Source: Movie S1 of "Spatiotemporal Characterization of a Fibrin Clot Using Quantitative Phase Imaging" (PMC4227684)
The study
The authors use spatial light interference microscopy (SLIM), a label-free quantitative phase method added to a phase-contrast microscope, to study fibrin in human blood plasma over time and in three dimensions.

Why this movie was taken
It is the time-lapse part of the work. Citrated human plasma, spun twice to reduce red blood cells and platelets (a few stray platelets may remain), was put in a small chamber between cover slips. Calcium solution (0.025 M) was added to start clotting, with contact activation by the glass, and the chamber was sealed. There is one panel, with no dye or label. Colour shows phase in radians, from yellow (about -0.1) through orange and red to black (about 0.7); phase depends on sample thickness and on the refractive index difference from the medium. 40X objective, NA 0.75; field about 60 µm across; scale bar 10 µm. Images were acquired at 1.2 Hz; the printed clock runs from 15 to 442 s over 63 frames, so about 7 s per frame on average.

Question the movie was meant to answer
Does the phase map of the plasma change after calcium is added, and if so when, where and in what form?

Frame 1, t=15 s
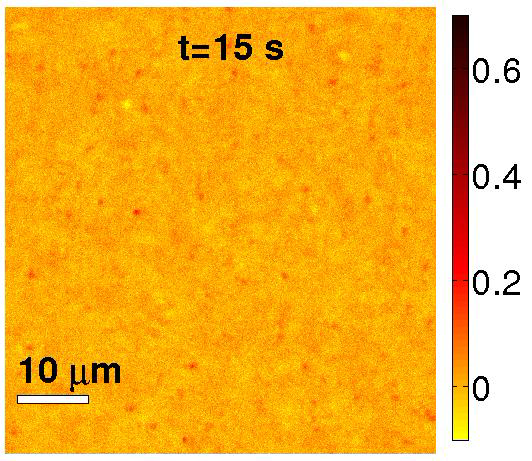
This is cell-poor human plasma, a solution of clotting proteins held in check because citrate binds the calcium they need. Adding calcium back releases the brake. On glass, factor XII is known to activate and start the intrinsic cascade through factors XI, IX and X, whose calcium-dependent complexes turn prothrombin into thrombin. With few platelets, those complexes must assemble on whatever lipid remains, such as vesicles, so thrombin should build slowly and then surge through feedback. Thrombin clips fibrinopeptides from fibrinogen, and the resulting fibrin monomers stack half-staggered into protofibrils, which bundle sideways into fibres and branch into a gel. Phase reports local dry protein mass, so the movie tests when dissolved fibrinogen, optically even, is gathered into dense fibres.

At 15 s the plasma is still liquid-like in its optics, probably in the lag phase: phase sits near zero across the field, with no strands, branches or mesh. Thrombin may already be forming, and monomers or short protofibrils would be too small and dilute to detect here. The scattered specks, mostly near 0.1 rad with one around 0.2, are a micrometre or less, smaller than intact platelets; they are probably vesicles, lipoprotein particles, platelet debris or small protein aggregates. Whether any seeds fibrin cannot yet be judged.

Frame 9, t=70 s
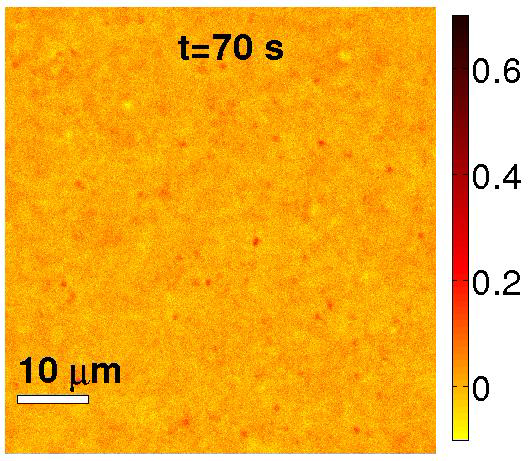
The plasma is still a liquid and still in its lag phase at 70 s: the background stays near zero phase, and no fibre, branch or local build-up of protein mass has appeared.

The particles give a second line of evidence. They take up new positions from one frame to the next, and none can be followed confidently over the roughly 7 s steps. That fits sub-micrometre bodies diffusing several micrometres, and in and out of focus, in a fluid of low viscosity, perhaps helped by slow flow. A spanning fibrin gel would be expected to trap or slow many of them. A few denser particles, up to about 0.3 rad, pass through around 36–43 s without leaving a lasting deposit, so they show no sign of seeding fibrin. Only a few low-phase spots stay put, probably marks on the glass or in the optics.

Factor activation and early thrombin formation are probably under way, but any fibrin oligomers remain too small or sparse to register.

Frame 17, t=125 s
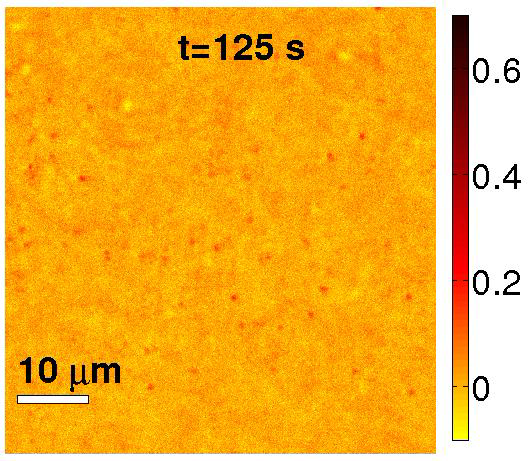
The plasma remains fluid and shows no fibrin at 125 s, so the lag phase now spans almost two minutes of recorded time. Recalcified, platelet-poor plasma activated by contact commonly takes minutes to clot, so this delay is unsurprising. Thrombin is probably still scarce, held down by antithrombin and by slow assembly of factor complexes on little lipid.

The particles still change places between frames, so no network is holding them. Two sit side by side at 104 s, and a ring-like body, perhaps a particle out of focus, appears at 118 s; neither persists, so neither marks growing fibrin. More faint specks are in view at 125 s, but particle numbers have fluctuated throughout, so this is not evidence of aggregation.

The steady background does not exclude early polymerisation. Assembly in a sealed chamber redistributes protein rather than adding it, so phase should change visibly only once fibrin bundles become thick enough to concentrate mass locally.

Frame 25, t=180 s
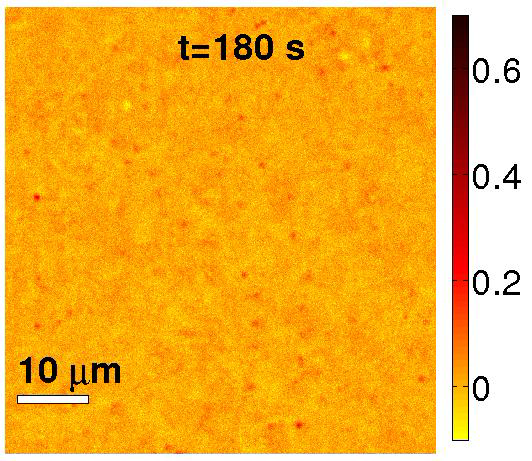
The plasma has still not visibly clotted at 180 s: phase stays near zero between the particles, with no strand or mesh, so the optical lag now lasts three minutes on the clock.

Particles continue to change places at every step, including denser ones near 0.2 rad, which appear at different sites at 146, 159 and 180 s and leave nothing behind. Any fibrin present is therefore probably not yet a network tight or stiff enough to hold them. Two or three specks lie in a short row near the field's edge at 180 s, but particles have passed close together before, so this counts as a fibre only if it stays and lengthens.

In purified fibrin, protofibrils are known to lengthen to roughly half a micrometre before bundling sideways. Some of this lag could be that hidden step, with thrombin feedback through factors V, VIII and XI building beneath it; these frames cannot separate that from simple thrombin scarcity.

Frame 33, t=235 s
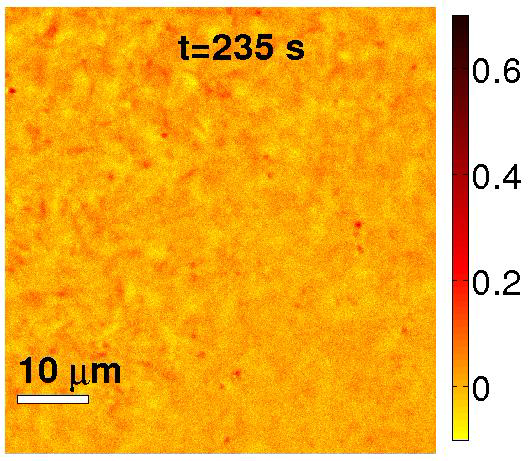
Fibrin has probably begun to appear, ending the optical lag at about 228–235 s. The plasma stays even through about 215 s, turns faintly mottled on its upper-left side at 228 s, and by 235 s carries short, hazy streaks a few micrometres long there, near 0.1 rad. Protein is becoming concentrated locally, as expected when protofibrils bundle into fibres thick enough to register. The lower-phase patches between streaks could be protein-depleted liquid, though phase-contrast halos could add to them.

The opposite lower corner remains smooth, so clotting is uneven across only 60 µm. Thrombin may have passed its threshold earlier on one side, through uneven calcium mixing or glass activation, with a front spreading from it; fibres lying at different depths could give the same pattern. In the smooth region, particles still change places, suggesting it remains fluid. The short row of specks at 180 s was gone by 187 s, so it was not a fibre.

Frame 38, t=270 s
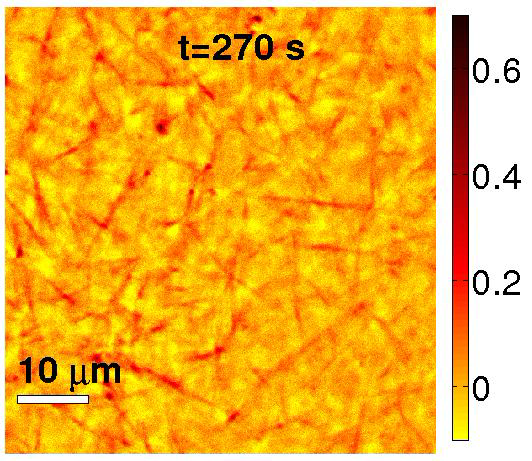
The plasma is now gelling: within 35 s, fibrin goes from faint streaks to straight, crossing fibres, many 5–15 µm long and reaching about 0.2 rad. This confirms the tentative onset at 228–235 s. Once visible, many fibres hold their place and gain phase, so they are probably thickening as protofibrils add sideways, fed by a surge of thrombin.

Fibrin appears first on the left and along the top, reaches the upper right by about 242–249 s, and enters the last smooth corner, diagonally opposite, by about 258 s; a long diagonal fibre shows there by 270 s. This graded order, roughly 2.5 µm per second across the field, supports a staggered thrombin threshold over fibres merely lying at different depths. It is several times faster than the 25–28 µm per minute typical of clots growing outward from an activator (PMC6532853), so much of the field was probably already primed.

Particles that once wandered are now held. A dense body near 0.4 rad arrives by 242 s and stays, as does a nearby pair, before a clear fibre shows beside the pair. A finer, unresolved mesh may have trapped them, or they may be stuck to glass. Several now sit on fibres, but capture and seeding look alike here.

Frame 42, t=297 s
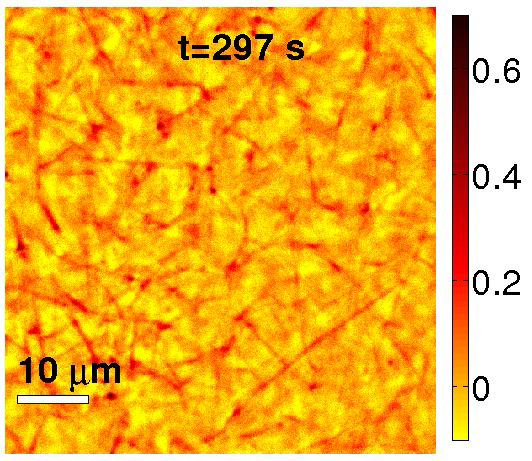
The fibrin has become a connected gel that is still gaining fibrin, though more slowly. Phase contrast between fibres and pores more than doubled from 235 to 270 s; from 270 to 297 s it rises by about a fifth, across the whole field and most in the last-clotting corner. Particles and crossings keep their lateral positions at every step, as expected for a network anchored to itself and probably to the glass. Fibres now link sites that looked separate, including the dense body and a crossing a few micrometres away. The long diagonal fibre in the last-clotting corner sharpens to over 20 µm and is crossed by another strand.

Other fibres fade over the same seconds, including a long one on the right and the stout one near the lower left. Fibrinolysis this fast is unlikely in plasma without added plasminogen activator. The dense body also weakens while a small particle nearby sharpens, so the gel is probably shifting in depth, or focus is drifting, by about 2 µm judged against the study's depth scan of a clot. Single fibres may therefore brighten through focus alone. The field-wide gain exceeds the contrast changes seen over a few micrometres of that scan, so protofibrils are probably still adding.

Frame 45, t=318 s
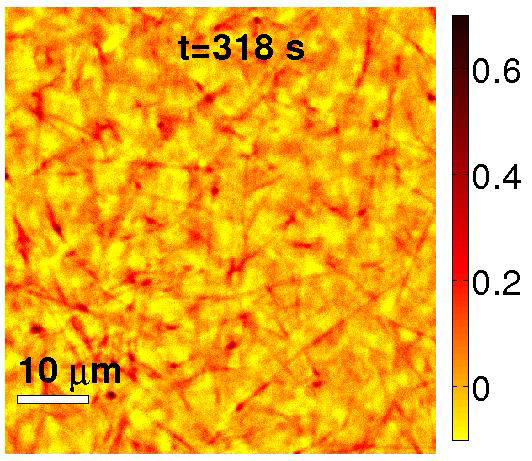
The clot is holding as an anchored three-dimensional gel while fibrin still accumulates: contrast between fibres and pores rises by another eighth or so from 297 to 318 s, in every part of the field. Protofibrils are probably still thickening the fibres, since the study's depth scan of a clot shows smaller contrast changes over comparable depths.

Crossings and attached particles mostly keep their lateral positions to within about half a micrometre, while individual fibres come and go in sharpness at an even pace from step to step. The fibre running to the upper crossing fades as the crossing resolves into a compact body with short arms; the long diagonal fibre breaks into segments, and a dense particle near the lower left sharpens. Such simultaneous, opposite changes across the field fit a steady shift in depth, about 1.5 µm over this interval, better than fibres dissolving or assembling one by one.

A few small specks, such as one right of centre at 304 s, appear for a single frame, so the liquid in the pores may still let particles diffuse. Factor XIIIa is probably cross-linking the fibres by now, which is known to stiffen fibrin, but it adds little mass and would not show here.

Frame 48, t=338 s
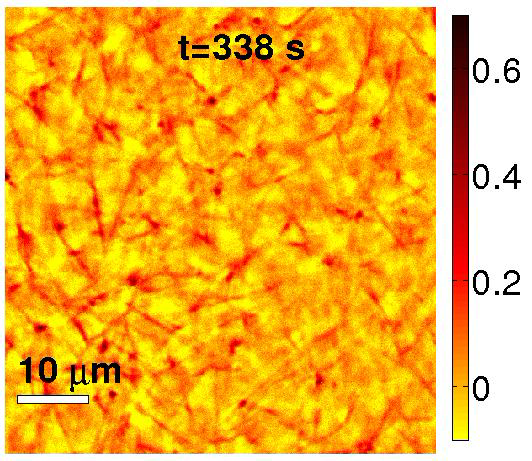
The clot remains a set, three-dimensional gel whose fibrin content has nearly levelled off: contrast between fibres and pores rises by only about 2% from 318 to 338 s. Most dense bodies and crossings stay within about half a micrometre of where they were, while the fibres in view change together and gradually. On the left, two fibres about 8–9 µm long, faint at 318 s, sharpen step by step into a V. Below them, a node that was already faintly present resolves with several fibres radiating from it. Over the same seconds the horizontal fibre beside the trapped pair fades, as does the long diagonal fibre in the last-clotting corner. Gains matched by losses favour successive layers passing through focus, by gel creep or focus drift, over new assembly or lysis.

The newly focused layer shows the architecture: straight fibres joined at nodes around fluid pores a few micrometres wide. The radiating node could be a true branch point, a particle that gathered or seeded fibres, or fibres overlapping within the depth of focus. Slow protofibril addition may continue, as most soluble fibrinogen is probably used up only gradually, but focus changes would mask it.

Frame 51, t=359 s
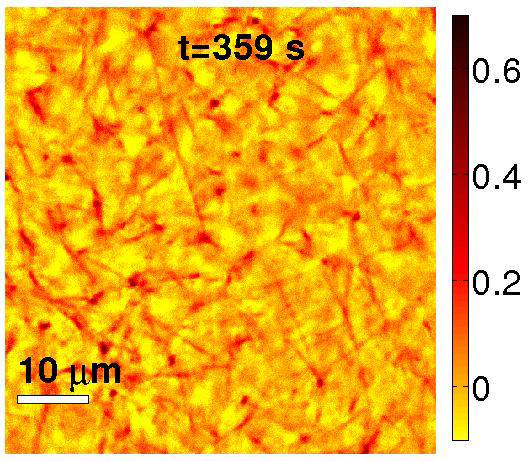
The clot stays anchored while another layer of its network comes into view. Most dense bodies and junctions hold within about half a micrometre from 338 to 359 s. Between them, a straight fibre at least 15 µm long emerges left of centre, partly at 345 s and clearly by 352 s, ending at a dense node that was already present. It appears in place along its length instead of extending from a tip, so it was probably there already, out of focus. Protofibrils adding sideways to a thin fibre could look similar.

Steep fibres also sharpen on the right, and one now reaches the dense body near the lower right. Meanwhile the right arm of the V, the strand to the upper dense body and the fibres of the radiating node fade. These mixed changes again favour a small depth shift over net assembly or lysis. The long fibre's straightness is consistent with tension, which fibrin fibres are known to carry as they polymerise, but the frames do not measure it.

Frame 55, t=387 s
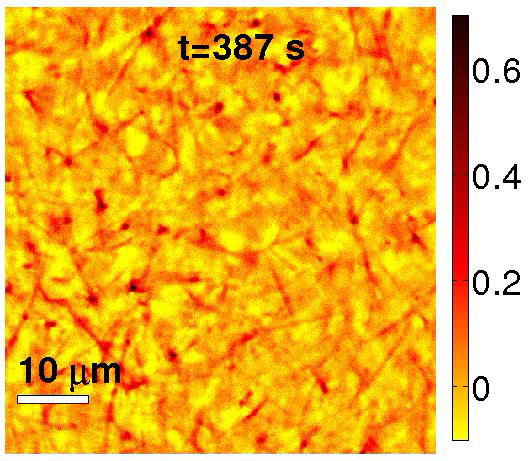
The clot remains an anchored gel, and the long straight fibre that emerged left of centre at 345–352 s now vanishes, supporting the view that it was one layer of the network passing through focus. It fades along its length from 366 s and is largely gone by 380 s, and the node at its lower end blurs too. Lysis that removed this fibre but spared its neighbours would be hard to explain.

Other fibres emerge over the same interval: a strand by the upper dense body, a steep one at upper right, and by 387 s a long oblique strand across the lower right, while the converging pair on the right, sharpest near 373 s, fades. Several elongated bodies resolve into compact, dense spots, which are probably trapped particles or junctions. Most bodies stay within about a micrometre, and their small offsets differ in direction, as tilted structures viewed at a new depth would. Net fibrin mass shows no clear trend.

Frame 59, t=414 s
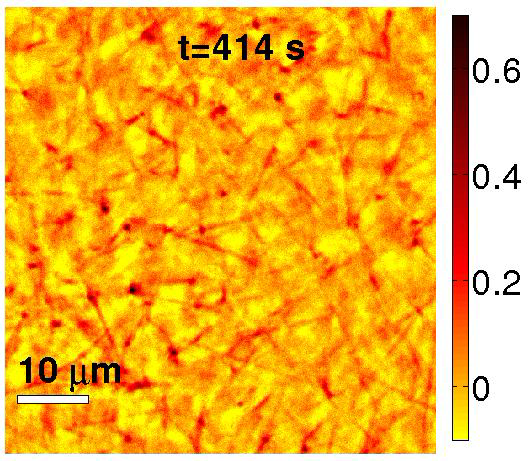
The clot remains an anchored gel, and the depth in focus now reveals fibres running through sites that had looked like isolated particles. Near the centre-left lies a row of three dense bodies. A straight fibre more than 10 µm long, already partly visible beside them at 387 s, sharpens gradually until it links past the row by about 407 s, and a second, fainter at first, diverges from the rightmost body over the same seconds. These bodies are therefore probably particles held on fibres, or junctions, though overlap in depth could mimic branching.

Above them, a fibre curving around a fluid pore resolves into two straight segments meeting at a sharp bend. Meanwhile the long oblique strand at lower right and the fibre by the upper dense body fade, so net assembly or lysis is again not evident.

Most bodies keep their spacing to within about a micrometre, with no collective drawing together. The gel therefore shows no retraction, as expected with few platelets to pull on the fibrin.

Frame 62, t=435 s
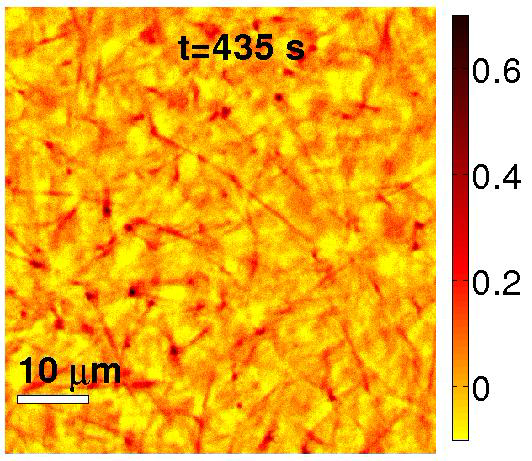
The clot remains an anchored gel, and its most striking new feature is a nearly straight fibre almost 30 µm long crossing its centre. Separate stretches of this fibre show by 428 s, and by 435 s they join into one strand ending near a small body already present at 414 s. Growth from a tip would not produce scattered pieces first, so the fibre was probably already there and came into focus, although sideways thickening by protofibrils could contribute.

The new fibre continues straight on from the upper arm of the bent fibre, while the lower arm shrinks to a detached stub. The sharp bend I described at 414 s was therefore more likely a branch point or two fibres overlapping in depth.

A steep strand also sharpens at lower right, while the fibre diverging from the row of three bodies and the strand beside the lower-left node fade. With dense bodies barely displaced, a depth shift still explains this better than net assembly, lysis or retraction.

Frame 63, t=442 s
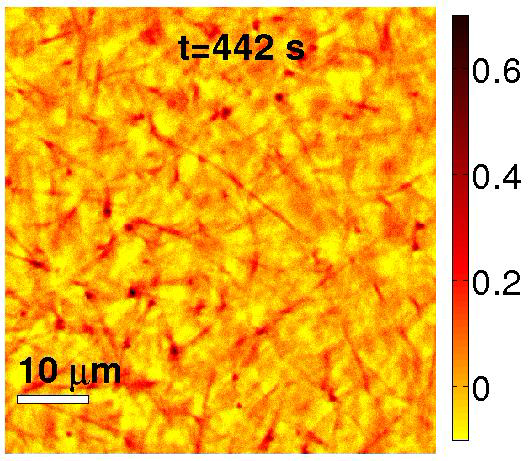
The clot ends the recording as an anchored gel, with little change in the last 7 s. The long central fibre stays in place and its middle stretch becomes more continuous past the fluid pore, while its far end and the small body there fade. At upper right, a steep strand fades from its junction as a short strand nearby sharpens. Gains matched by losses along one fibre and between neighbours again fit a slight depth shift better than growth or lysis. Dense bodies keep their spacing, so there is still no retraction.

Over the whole movie, the plasma's phase map changes from nearly even to fibrous. After a lag of more than 200 s, fibrin becomes visible at about 228–235 s on the upper left and spans the field by about 270 s, as expected if thrombin builds slowly, then surges. Contrast between fibres and pores keeps rising until about 320 s, so assembly outlasts gelation by most of a minute, and then stays nearly level. The later turnover of individual fibres is mostly depth change, though slow thickening could hide beneath it.

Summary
Restoring calcium to citrated plasma lets clotting factors generate thrombin, which is known to convert fibrinogen into fibrin monomers. These stack into protofibrils, which bundle into fibres. Phase follows local dry mass, so it registers fibrin only once protein is concentrated into thick enough bundles.

From 15 to about 215 s the plasma stayed optically even, and its small particles changed place between frames, as in a fluid. Thrombin was probably building unseen. Fibrin became visible at about 228–235 s as hazy streaks on the upper left. By 270 s straight, crossing fibres up to about 0.2 rad spanned the field and dense bodies had stopped wandering, consistent with a late thrombin surge and gelation.

Fibrin kept accumulating after the gel had formed: contrast between fibres and pores rose by about a third from 270 to about 320 s in every part of the field, then stayed nearly level to 442 s. The clot was then a porous gel, anchored laterally, with only about 1 µm of common sideways drift. Individual fibres appeared and faded gradually. Compared with the study's depth scan of a clot, this turnover fits the plane in focus moving through the gel at roughly 0.06 µm per second. Lysis and retraction were not evident.

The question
Yes, the phase map changes, and the movie answers when and in what form clearly, but where only partly. At 15 and 180 s phase is near zero apart from specks. Change starts at about 228–235 s, reaches half its final contrast at about 256 s, and by 270 s fibrin fibres, junctions and lower-phase pores fill the field, as still seen at 318, 387 and 442 s. Mean phase hardly changes, as expected if protein is regathered and not added. The lower-phase areas fit protein-poor liquid, with a possible halo contribution.

Laterally, fibrin appears first on the upper left and last in the opposite lower corner. Onset at different depths is unresolved, one field cannot locate the clot's origin, and without an uncalcified control the movie alone does not prove that calcium caused the change.

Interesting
First, fibrin crossed the 60 µm field in roughly 30–40 s, about 2.5 µm per second. Clots growing outward from an activator typically advance at 25–28 µm per minute (PMC6532853), several times slower, so a thrombin wave spreading through unprimed plasma is unlikely. Uneven calcium mixing or graded glass activation, with the whole field near its threshold, is more likely. I am fairly sure of the order but unsure of the cause. A wider field with a fluorogenic thrombin substrate, varied mixing and passivated glass would separate these.

Second, a dense body and a nearby pair stopped moving by about 242 s, before a clear fibre showed beside the pair. A mesh too fine to resolve may have trapped them, they may have seeded fibrin, or they may have stuck to glass. Confidence is low. Tracking at the full 1.2 Hz, labelling for platelet CD41 and phosphatidylserine, and adding inert beads would test this.

Third, whole fibres rose and faded over one to two minutes while junctions drifted little sideways. The view probably passed through 8–9 µm of clot from 297 to 442 s. I favour focus drift, but axial gel creep is possible, and either could hide slow thickening after 320 s. Repeated z-stacks with beads on the glass and in the gel, plus fluorescent fibrinogen, would distinguish them.

